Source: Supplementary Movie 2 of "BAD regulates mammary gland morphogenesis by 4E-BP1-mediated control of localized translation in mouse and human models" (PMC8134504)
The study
The authors compare normal BAD with 3SA, a form that cannot be phosphorylated at three serines, in mice and in MCF10A cells, a non-transformed human breast line. In a Matrigel and collagen-I gel, MCF10A cells form multicellular cysts, whose edge cells can extend protrusions into the gel.

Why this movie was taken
BAD is best known as an apoptosis sensitizer, so apoptosis-related signalling was tested. The cells lack their own BAD and express human wild-type BAD (WT, top row) or 3SA (bottom row). Columns, left to right: control; z-VAD-fmk, a pan-caspase inhibitor; ABT-737, a BH3 mimetic that disrupts BAD binding to Bcl-XL. Imaging is brightfield, with no fluorescent marker. Asterisks were added by the authors: red for protrusions they scored as stable, green for unstable. Filming began on day 3 of culture; the printed clock runs from 00 to 23 hrs over 24 frames, about 1 h apart. No scale bar is visible.

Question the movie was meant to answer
How do cyst protrusions behave over time with each form of BAD, with and without each drug?

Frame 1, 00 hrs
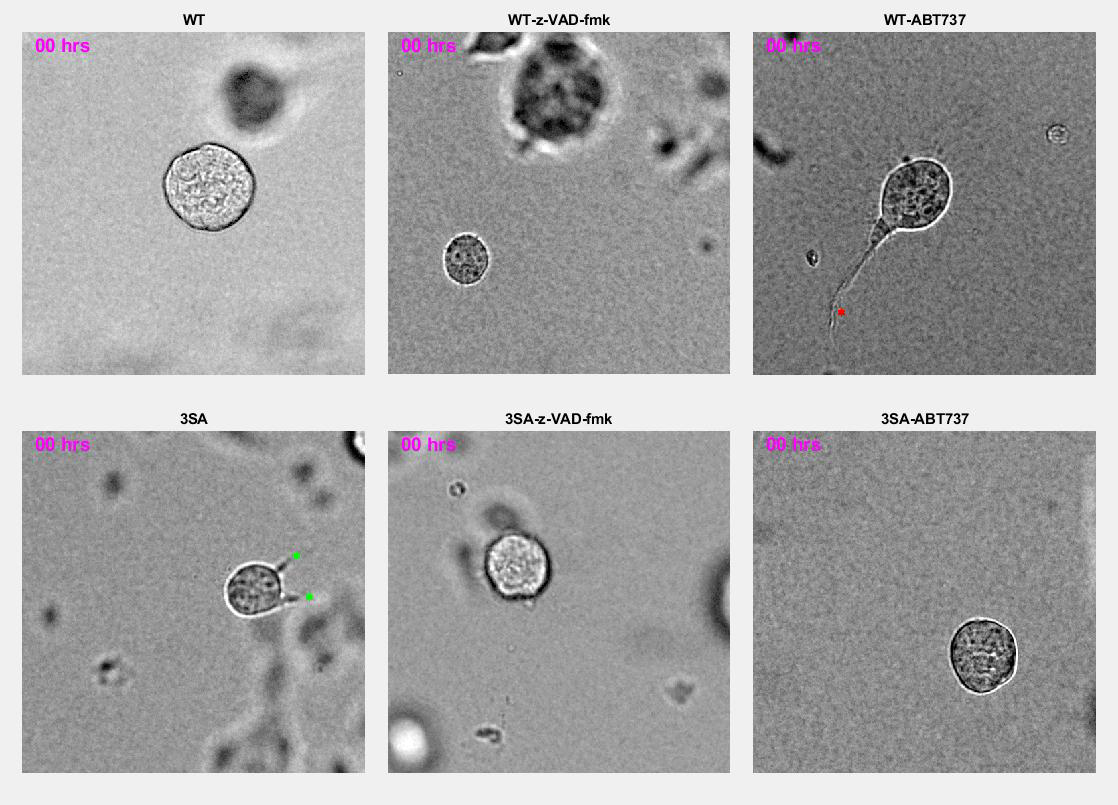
Each followed cyst is a small ball of MCF10A mammary epithelial cells growing in a Matrigel and collagen-I gel. In such gels, edge cells generally push out protrusions by assembling actin, then hold them by adhering to the matrix; a protrusion that fails to anchor or keep assembling is withdrawn. Known BAD biology gives the test its logic: phosphorylated BAD binds 14-3-3 and leaves Bcl-XL (PMC1368972), whereas 3SA cannot be switched off this way and should stay free to bind Bcl-XL and sensitize cells to death. If 3SA acts through caspases, z-VAD-fmk should rescue it. ABT-737 takes over BAD's place on Bcl-XL (PMC7352695), so it should rescue 3SA if the BAD–Bcl-XL complex is the problem, or make WT behave like 3SA if a blocked Bcl-XL is.

At day 3 the cysts are at different stages. The WT cyst in ABT-737 already has one protrusion, broad at its base and tapering to a thread nearly two cyst diameters long; it may have grown before the drug was added, so only what follows can test the drug. The untreated 3SA cyst has two short, neighbouring protrusions, so 3SA does not prevent initiation. The other four cysts are rounded, with no clear protrusions. None of the followed cysts is visibly fragmenting. The stability scores rest on behaviour over time, which one frame cannot show.

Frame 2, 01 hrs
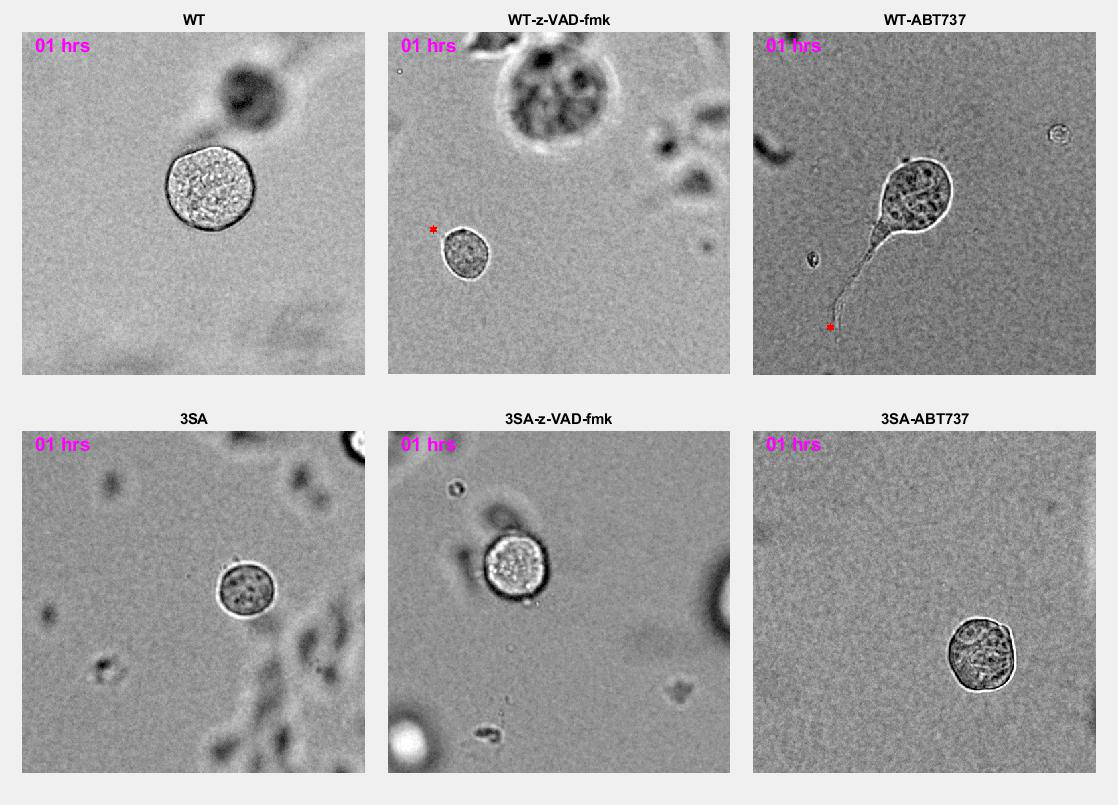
The untreated 3SA cyst has lost both its protrusions within an hour and is round again, so its edge cells could start protrusions but not hold them. The likeliest cause is retraction: actin at the tips stopped assembling or the grip on collagen failed, and actomyosin tension pulled the processes back. The cyst body stays sharp and intact, which argues against the cells having died, although a slight shift in focus could hide thin remnants.

The WT cyst in ABT-737 keeps its long protrusion at much the same length and with the same broad base, as expected if it is anchored in the gel. The WT cyst in z-VAD-fmk has become slightly pointed on one side, perhaps an edge cell beginning to push out; it already carries a stable mark, but no process is visible there yet. The untreated WT cyst and the two drug-treated 3SA cysts still lack clear protrusions.

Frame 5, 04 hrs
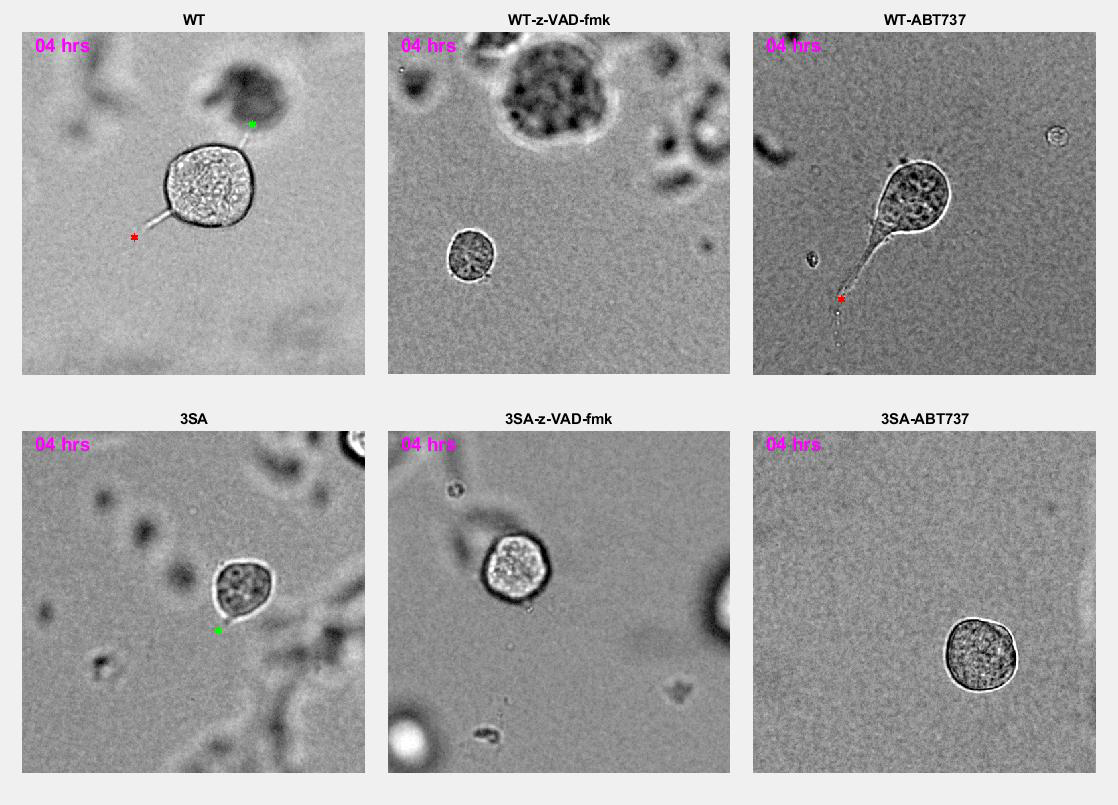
The untreated WT cyst has begun to invade: one edge cell sent out a thin, straight process by 02 hrs that lengthened each hour, and a fainter second one, scored unstable, appeared on the far side at 03 hrs. Steady lengthening suggests that actin assembly is keeping pace and the process is gripping collagen.

The untreated 3SA cyst keeps starting over. A small bump came and went around 02 hrs, and by 04 hrs a short point had emerged from a different site, so initiation still works while persistence fails. The 3SA cyst in ABT-737 made only a brief nub at 02 hrs; the one in z-VAD-fmk made nothing clear.

The WT protrusion in ABT-737 has shortened by about a quarter, leaving a beaded thread beyond its tip, probably membrane still stuck to the gel, while its broad base holds. The WT cyst in z-VAD-fmk lost its point by 02 hrs and has stayed round, so that attempt was transient despite its stable mark.

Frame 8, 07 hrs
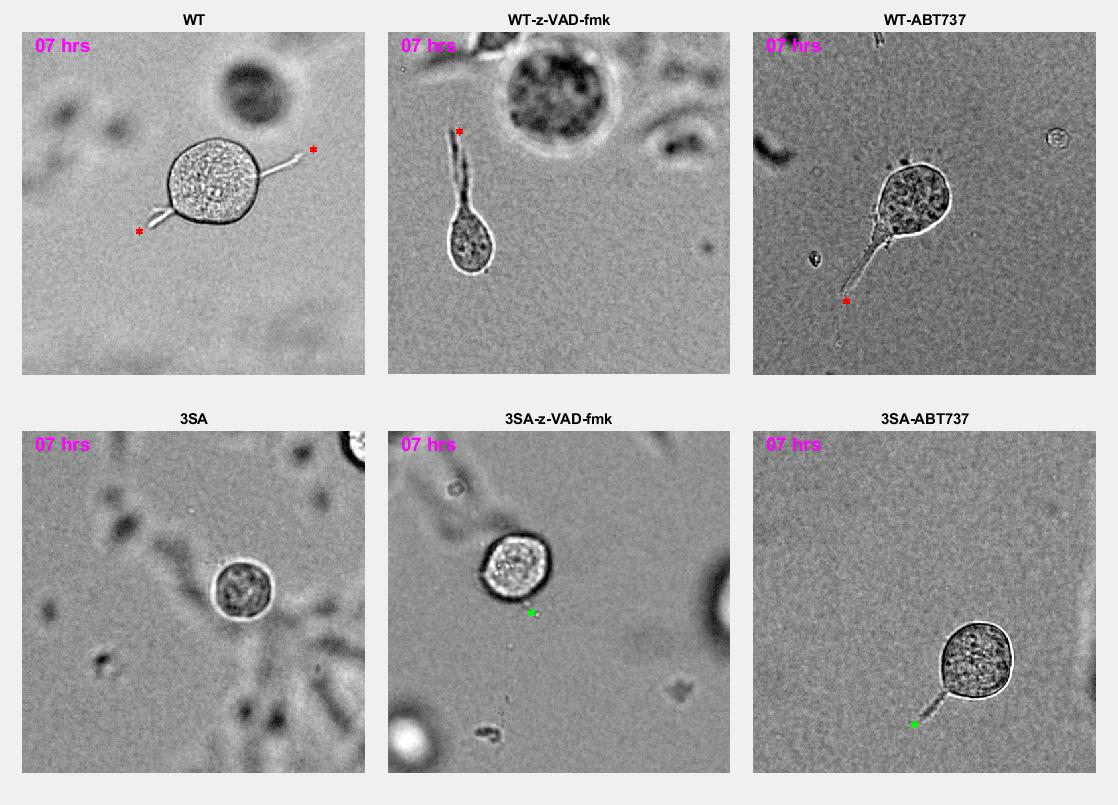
WT cells are now building protrusions that last, and can do so with caspases blocked. The WT cyst in z-VAD-fmk went from a nub at 05 hrs to a process about one and a half cyst diameters long by 07 hrs, made of two close, parallel strands of unequal length on a shared base, its body drawn into a teardrop. That shape suggests the tip is anchored and pulling, or that cell material is moving into the process.

The untreated WT cyst lost its faint second process by 05 hrs, so WT attempts can fail too. It then sent out another from a different site, which lengthened through 07 hrs; its first process persists, slightly shorter and now forked. The WT protrusion in ABT-737 holds its length.

Untreated 3SA withdrew its latest protrusion by 05 hrs and stayed round. 3SA in z-VAD-fmk made only tiny, brief projections, giving no sign of rescue. 3SA in ABT-737 extended a process about half a cyst diameter long by 07 hrs; it is scored unstable, so its persistence remains to be seen.

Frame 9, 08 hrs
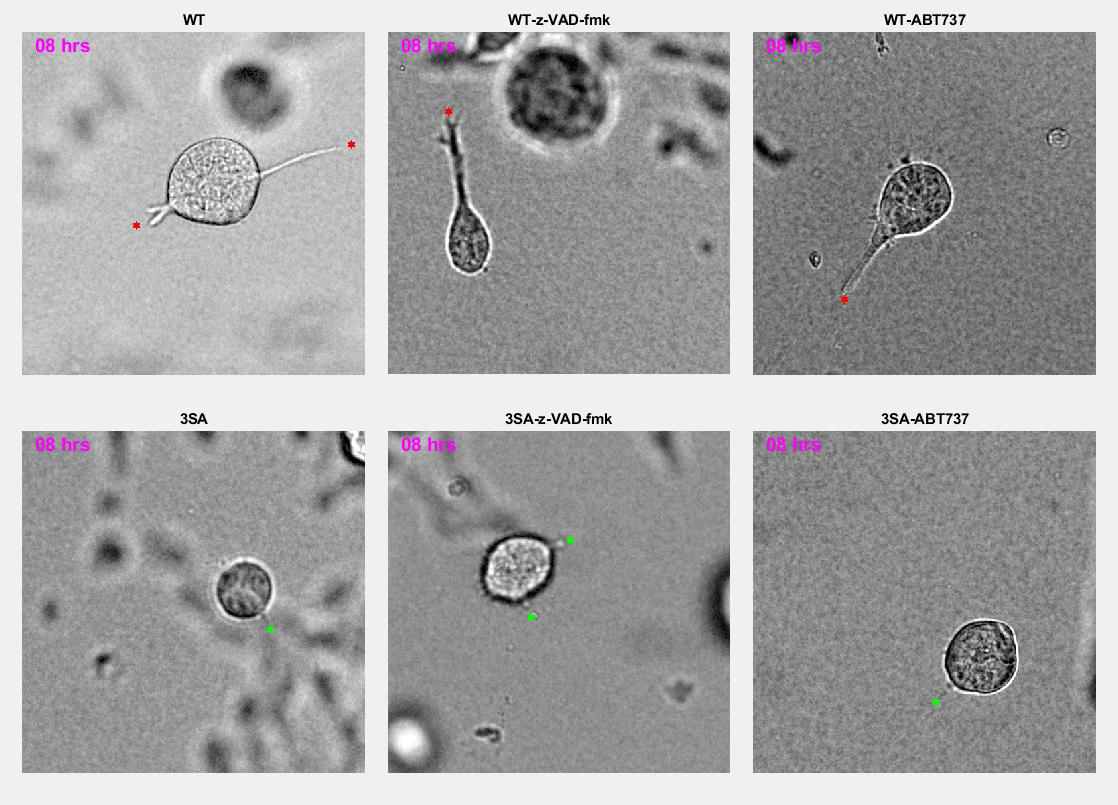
The contrast between holding and losing protrusions sharpens this hour. The 3SA cyst in ABT-737 has withdrawn its process, about half a cyst diameter long at 07 hrs, to a small nub with at most a faint thread beyond it. Its body remains intact, so retraction is likelier than death. In this cyst, displacing BAD from Bcl-XL allowed outgrowth but did not secure it.

The untreated WT cyst nearly doubled its newer process, to almost a cyst diameter, while its older forked one shortened slightly and its two branches spread. Its edge cells are probably extending and remodelling independently. In z-VAD-fmk, the WT process lengthened a little, its two strands now reading as one shaft, and gained small side spikes near its tip, perhaps probing for collagen; in other MCF10A cysts, short actin spikes probe the matrix and precede longer protrusions (PMC8394122). The body narrowed slightly, consistent with cell material moving into the process or with pull from an anchored tip. WT in ABT-737 is unchanged.

Untreated 3SA and 3SA in z-VAD-fmk show only tiny projections, one and two respectively, so initiation continues and caspase inhibition still gives no visible rescue.

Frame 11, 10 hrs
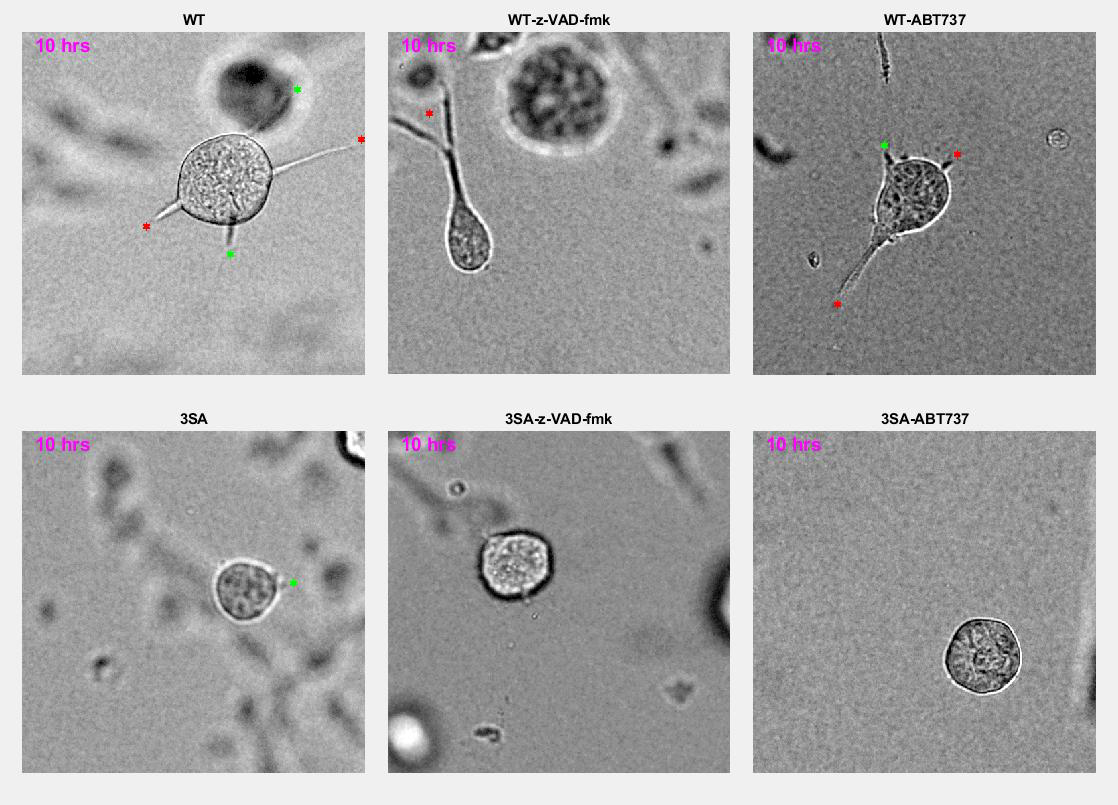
WT cells are now elaborating their invasion: they branch existing processes and start new ones while keeping the old. In z-VAD-fmk, a side spike near the WT tip became a distinct branch by 09 hrs, and by 10 hrs it rivalled the main shaft, leaving the field of view. This supports the idea that the spikes were probing; one probably found enough grip on collagen to sustain actin-driven growth.

The untreated WT cyst held its long process at about one cyst diameter and resolved its fork into one straight process, apparently by withdrawing a branch. It also started two processes at 09 hrs that lengthened by 10 hrs, although both are scored unstable. WT in ABT-737 kept its anchored process and raised two stubs on the opposite side, where small bumps already sat.

3SA cells keep resetting. The untreated cyst made two points at 09 hrs, lost both, then pushed from another site. Both drug-treated cysts had withdrawn their projections by 09 hrs and remain rounded and intact, so neither drug has secured persistence here.

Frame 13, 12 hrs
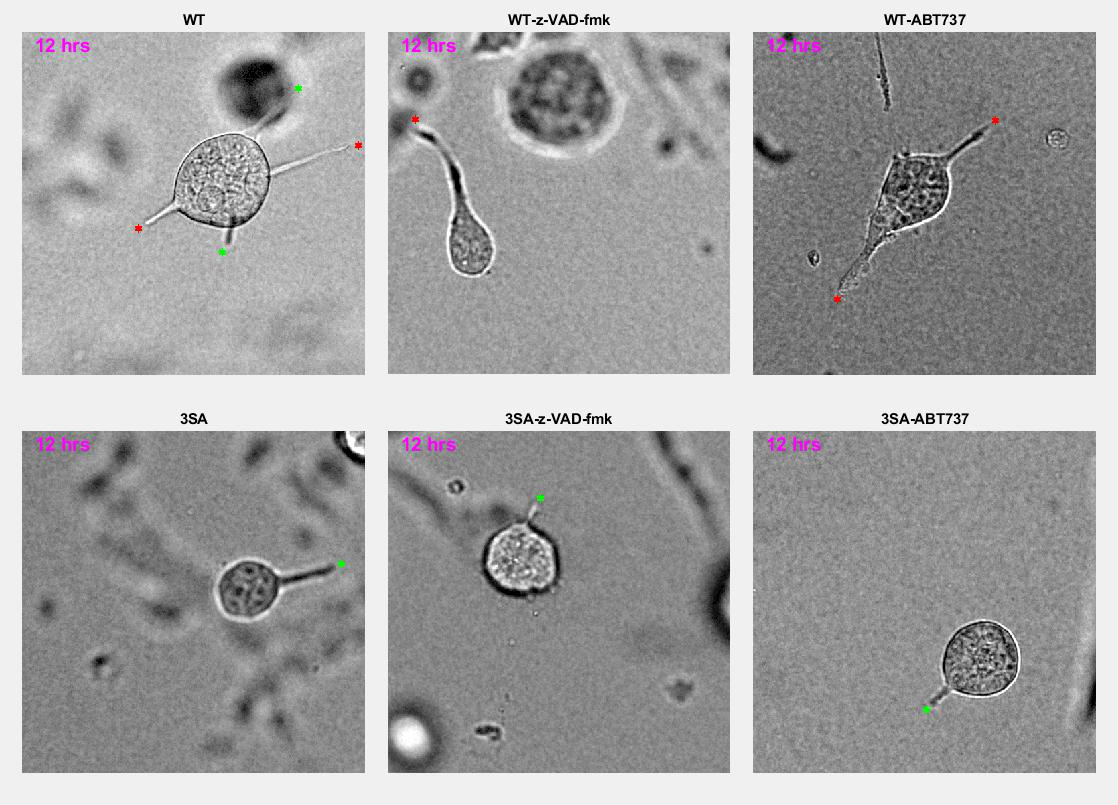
The 3SA cells can drive fast outgrowth, so elongation itself is not what they lack. The untreated 3SA cyst extended the point seen at 10 hrs to about half a cyst diameter by 11 hrs and nearly a full one by 12 hrs, its longest yet, straight and still scored unstable. Both drug-treated 3SA cysts also restarted: in ABT-737, a nub grew to about a third of a cyst diameter, while in z-VAD-fmk one tiny projection vanished and another emerged from a different site. Whether any of these persists is not yet known.

WT cells are keeping some processes and discarding others. In z-VAD-fmk, the original shaft shrank to a stub by 11 hrs and then disappeared, leaving the newer branch as a single curved process, probably the better-anchored arm. That arm also drew back, from beyond the edge of the field at 11 hrs to well inside it by 12 hrs, and thickened, so selection was not simple growth. In ABT-737, one stub withdrew while the other grew several-fold, to about two-thirds of a cyst diameter; the body now looks stretched toward both processes, suggesting tension or cells moving into their bases. Untreated WT largely held its four processes.

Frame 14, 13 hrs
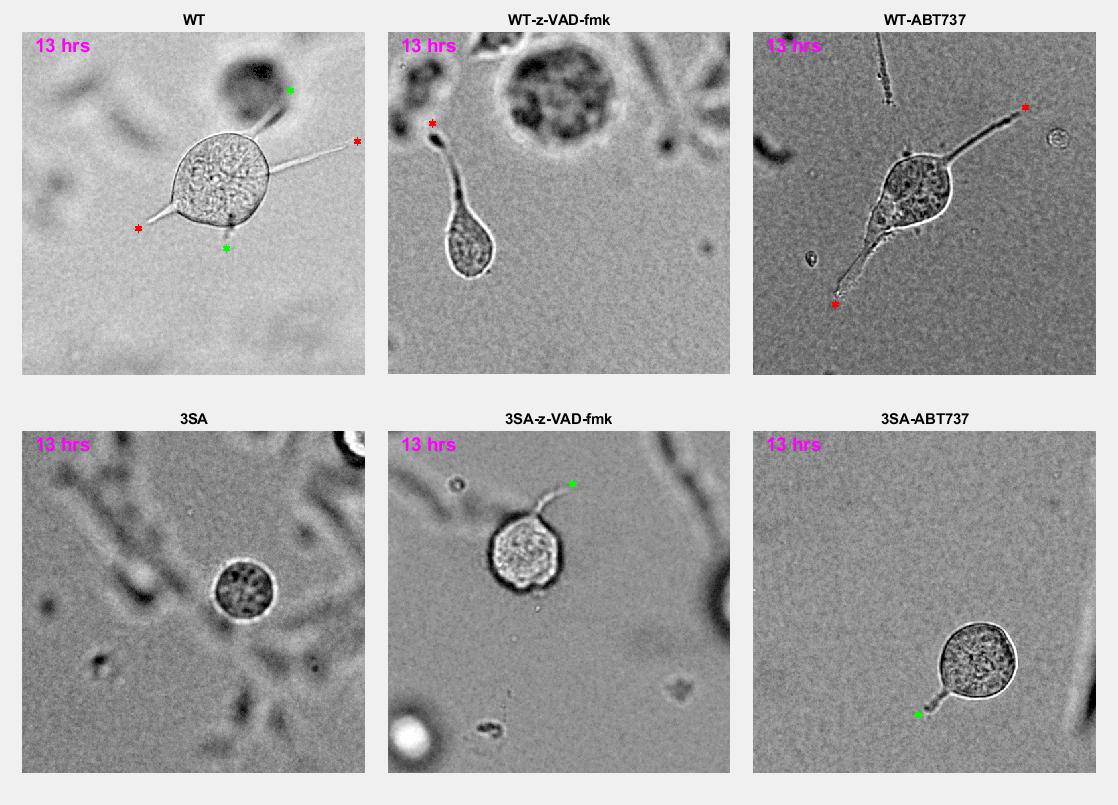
The untreated 3SA cyst has lost its longest protrusion within an hour: the process, nearly a cyst diameter long after roughly two hours of growth, is gone and the body is round and intact. Reaching that length therefore did not secure it. Loss faster than growth fits failed grip on collagen followed by actomyosin recoil, although rapid actin disassembly could look the same.

With z-VAD-fmk, the 3SA cyst lengthened its projection to about two-thirds of a diameter, curved and its longest so far. Caspase inhibition clearly permits outgrowth here, but the process is scored unstable and persistence is untested. 3SA in ABT-737 gained slightly.

The WT cyst in ABT-737 lengthened its newer process by about two-thirds, while its older one kept its reach. The broad base of the older process now bulges as a lobe set off from the body by a visible border, probably a cell or cell material positioned at its root. In z-VAD-fmk, the WT process shortened and straightened without collapsing. Untreated WT kept both stable processes, while its lower unstable one shortened and faded.

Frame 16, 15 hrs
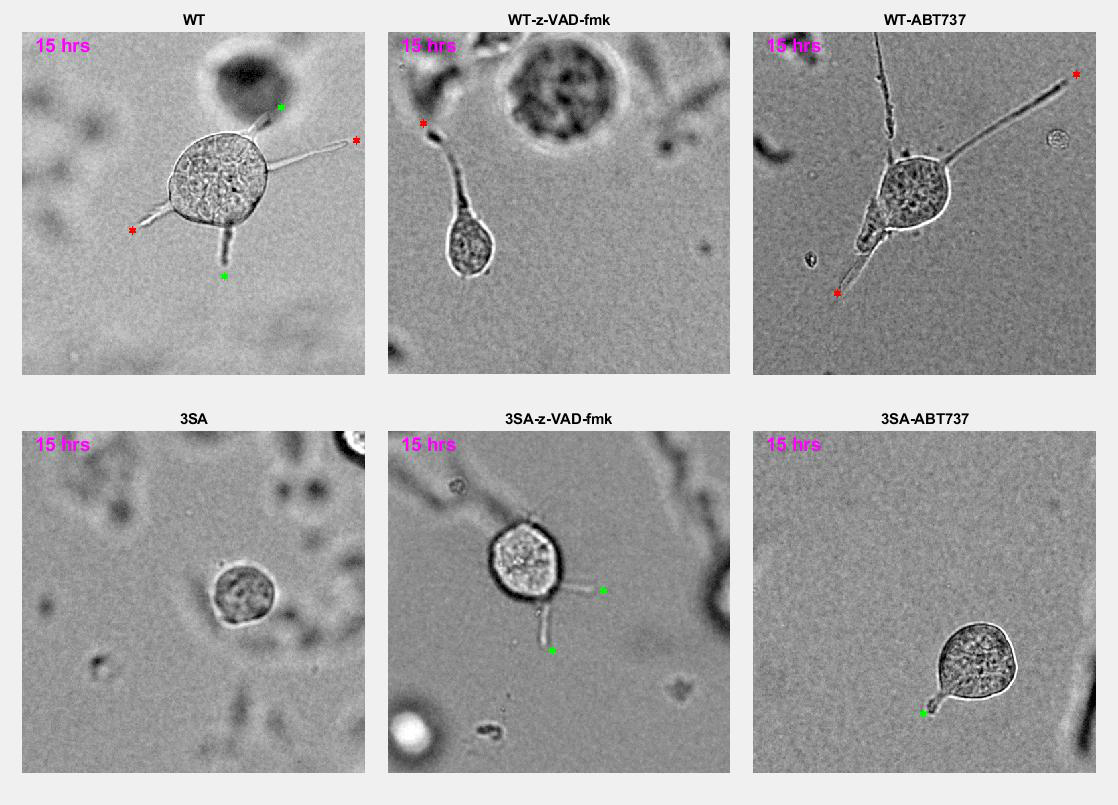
The 3SA cells in z-VAD-fmk replace protrusions rather than build on them. The long curved process was still present at 14 hrs, when two new ones had emerged elsewhere on the cyst; by 15 hrs it was gone, while the new pair had lengthened to about half a cyst diameter. Blocking caspases therefore leaves initiation vigorous but did not preserve that process. The 3SA process in ABT-737 shortened slightly, and untreated 3SA stayed intact without a clear protrusion.

The WT cyst in ABT-737 extended its newer process to about two cyst diameters. The lobe at the base of its older one swelled and reached a little further out along the shaft, which suggests a cell or cell material moving outward. A process from outside the field, probably a neighbour's, advanced toward this cyst, and by 15 hrs the cyst had raised a thin spike toward its tip. A small gap still separates them, so the cells may be sensing each other or sharing a track in the gel, but contact is not shown.

Untreated WT regrew its fading lower process to nearly half a diameter, so shortening need not mean loss. Its stable processes and the WT one in z-VAD-fmk held.

